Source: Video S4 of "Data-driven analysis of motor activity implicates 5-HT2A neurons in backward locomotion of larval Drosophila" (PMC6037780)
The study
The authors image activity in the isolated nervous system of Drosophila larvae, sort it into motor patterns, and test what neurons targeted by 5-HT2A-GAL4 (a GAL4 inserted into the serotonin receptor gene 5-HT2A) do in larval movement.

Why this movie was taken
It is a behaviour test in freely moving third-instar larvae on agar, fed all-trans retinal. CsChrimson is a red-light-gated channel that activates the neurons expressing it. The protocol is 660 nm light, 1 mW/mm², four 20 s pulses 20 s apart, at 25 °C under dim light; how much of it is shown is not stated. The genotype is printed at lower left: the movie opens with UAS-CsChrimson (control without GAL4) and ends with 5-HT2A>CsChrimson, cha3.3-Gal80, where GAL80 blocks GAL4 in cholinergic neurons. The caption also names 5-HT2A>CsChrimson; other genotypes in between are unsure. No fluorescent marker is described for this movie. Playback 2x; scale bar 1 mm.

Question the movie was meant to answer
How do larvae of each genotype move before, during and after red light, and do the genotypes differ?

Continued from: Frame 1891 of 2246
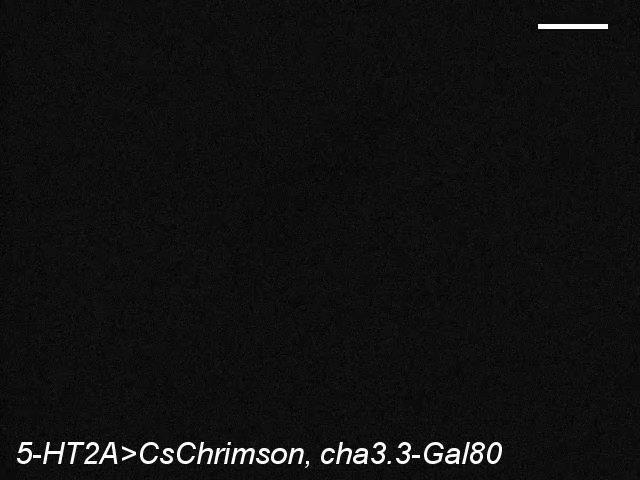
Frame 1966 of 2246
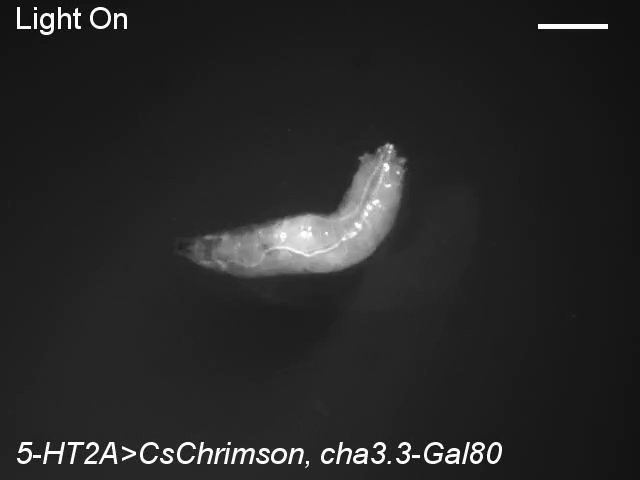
The 5-HT2A>CsChrimson, cha3.3-Gal80 larva steers and crawls forward under red light instead of retreating. Its tapered, mouthpart-bearing head starts angled to one side and swings about 2 mm to the other over a nearly stationary tail. Against agar marks, the tail then advances about 0.9 mm and the head about 0.7 mm; next the head extends another 1 mm while the tail hardly moves, stretching the body from about 3.6 to 4.3 mm, as in forward strides. The head then swings back by more than 3 mm and the front appears to extend along the new line, probably through one-sided contraction followed by renewed anterior elongation. The tail slips back only about 0.2 to 0.3 mm during this swing, too little to indicate backward strides.

A second cholinergic GAL80 line therefore gives a similar result, strengthening the case that cholinergic targeted neurons drive retreat. It remains one larva early in its pulse, so a later reversal is possible.

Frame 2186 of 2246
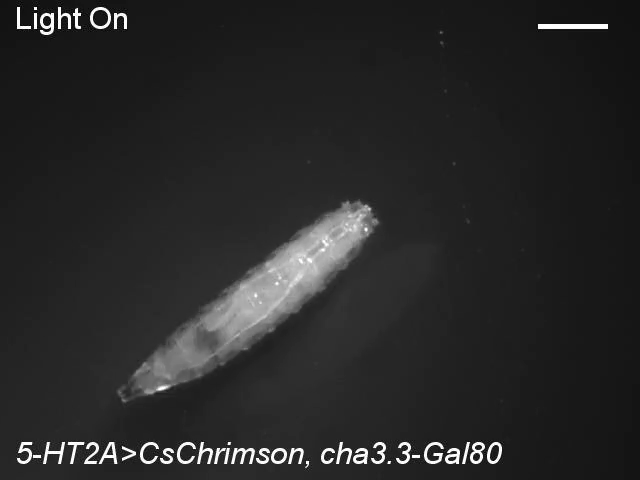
The 5-HT2A>CsChrimson, cha3.3-Gal80 larva completes its head swing as a turn, makes a second sharp turn, then settles into a forward run under red light. Its rear first straightens into line behind the head and the body takes several forward strides. The head then bends to almost a right angle on one side and extends there over a nearly stationary tail, withdraws, and swings to the opposite side, where the larva stays. One-sided anterior contraction probably shifts from one flank to the other, so the first direction is sampled and rejected, as in the other cholinergic-GAL80 larva.

Along the chosen heading, head and tail both advance roughly 6 mm head-first in repeated strides. The head alternates between blunt and thin, with one slight deflection on the way, and finally becomes thin as the body lengthens from about 3.9 to 4.4 mm, as expected when anterior segments re-extend during a forward stride.

A delayed retreat now looks less likely in this animal too. Agreement between two cholinergic GAL80 lines strengthens the case for cholinergic targeted neurons driving reversal, although each is represented by one larva and genetic-background effects are not excluded.

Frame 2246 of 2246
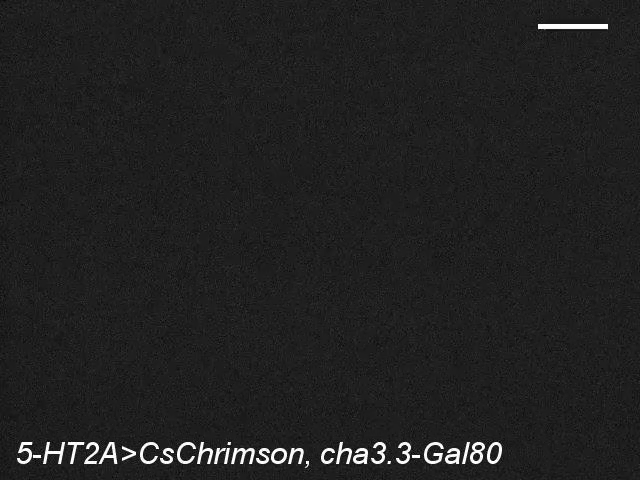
The 5-HT2A>CsChrimson, cha3.3-Gal80 larva goes back to casting its head as the red light ends. In the last lit view its head is already drawn in and curled to one side. After light-off the body is straight again at about 3.8 mm; the head then turns blunt, bends to one side and extends along the new line, turning the front by roughly 45° over a stationary tail. This is probably one-sided anterior contraction followed by re-extension, as in its earlier turns. Because the head movement began before the light ended, it need not be an off-response. No rolling or backward stride appears, but the larva is seen for only a few dark views before the field is empty, so resumed crawling and any slower off-response remain unknown.

Across the clips, only the larva with unrestricted 5-HT2A-GAL4 expression retreated in red light, and it stopped when the light ended. The control and all three GAL80 larvae moved forward. This supports backward drive from cholinergic cells, probably in the nerve cord, with one larva per genotype.

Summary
Larvae crawl by passing muscle contractions along the body. Known nerve-cord circuits send waves tail to head for forward travel and head to tail for backward travel, while one-sided contraction steers. CsChrimson lets red light fire the 5-HT2A-GAL4 neurons.

The control, without GAL4, crawled forward and cast its head under light (frames 86–411). The 5-HT2A>CsChrimson larva bent and probed in the dark, then began backing up within about 16 frames of light-on, covering about 8 mm tail-first in about 14 discrete strides (546–857). It stopped part-way through a stride cycle in the dark (876–897). The tsh-Gal80 larva, with GAL4 probably blocked mainly in the nerve cord, crawled forward before and during light (901–1277). The cha-Gal80 and cha3.3-Gal80 larvae cast their heads and crawled forward under light (1441–1725 and 1897–2189). The reversal drive therefore probably needs targeted cholinergic cells and tsh-expressing cells, perhaps the same nerve-cord neurons. In other work, brain descending MDNs still drive retreat when tsh-expressing cells are removed from the activated set (PMC6097840), so MDN activation alone would not easily explain the tsh-Gal80 result.

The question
The movie answers this partly. During light the genotypes clearly differ: only 5-HT2A>CsChrimson retreated (546–857), while the control (86–389), tsh-Gal80 (989–1277), cha-Gal80 (1441–1725) and cha3.3-Gal80 (1897–2189) larvae moved forward and steered. Before light, tsh-Gal80 (901–973) and cha3.3-Gal80 (1801–1881) crawled forward; the control held a bend, 5-HT2A>CsChrimson probed, and cha-Gal80 bent and re-extended, so baselines are not matched. After light, retreat stopped (876–897), cha-Gal80 crawled forward nearly 3 mm and then turned its head (1741–1797), the control partly opened its bend (409–449), tsh-Gal80 showed what looks like one more forward stride (1293–1305), and cha3.3-Gal80 bent its head aside (2205–2213). Each genotype is one larva and one lit stretch, so frequency, repeatability and the exact cells remain untested.

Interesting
Retreat kept its stride length to the last lit view while the stride interval lengthened from about 20 to 24 frames; after light-off the tail stepped out once more but the head never followed (831–897). The backward state may need continuous drive to start each new wave rather than acting as a self-sustaining switch. Confidence is moderate, because the dark clip is only about one stride long. Varying pulse length and measuring the time to stop and to resume forward crawling would test this.

The front was nearly straight at the first lit view, then kinked sharply sideways as retreat began and later straightened (545–581). In other work, asymmetric contraction accompanies backward waves more often than forward ones (PMC4637366), so the bend may be part of the backward program; an ordinary head sweep coinciding with light-on is the alternative. Confidence is low to moderate. High-speed filming of many onsets, with light triggered at known postures, would separate these.

The tsh-Gal80 larva ran almost without head casts under light (989–1277), while both cholinergic-GAL80 larvae cast widely (1505–1649, 1905–2073). Targeted neurons still active in the brain might suppress turning, but the tsh-Gal80 larva already ran straight in the dark (901–973), so individual variation explains it at least equally well. Confidence is low. Counting casts in many larvae, with retinal-free and GAL80 controls, and mapping remaining CsChrimson expression would test it.

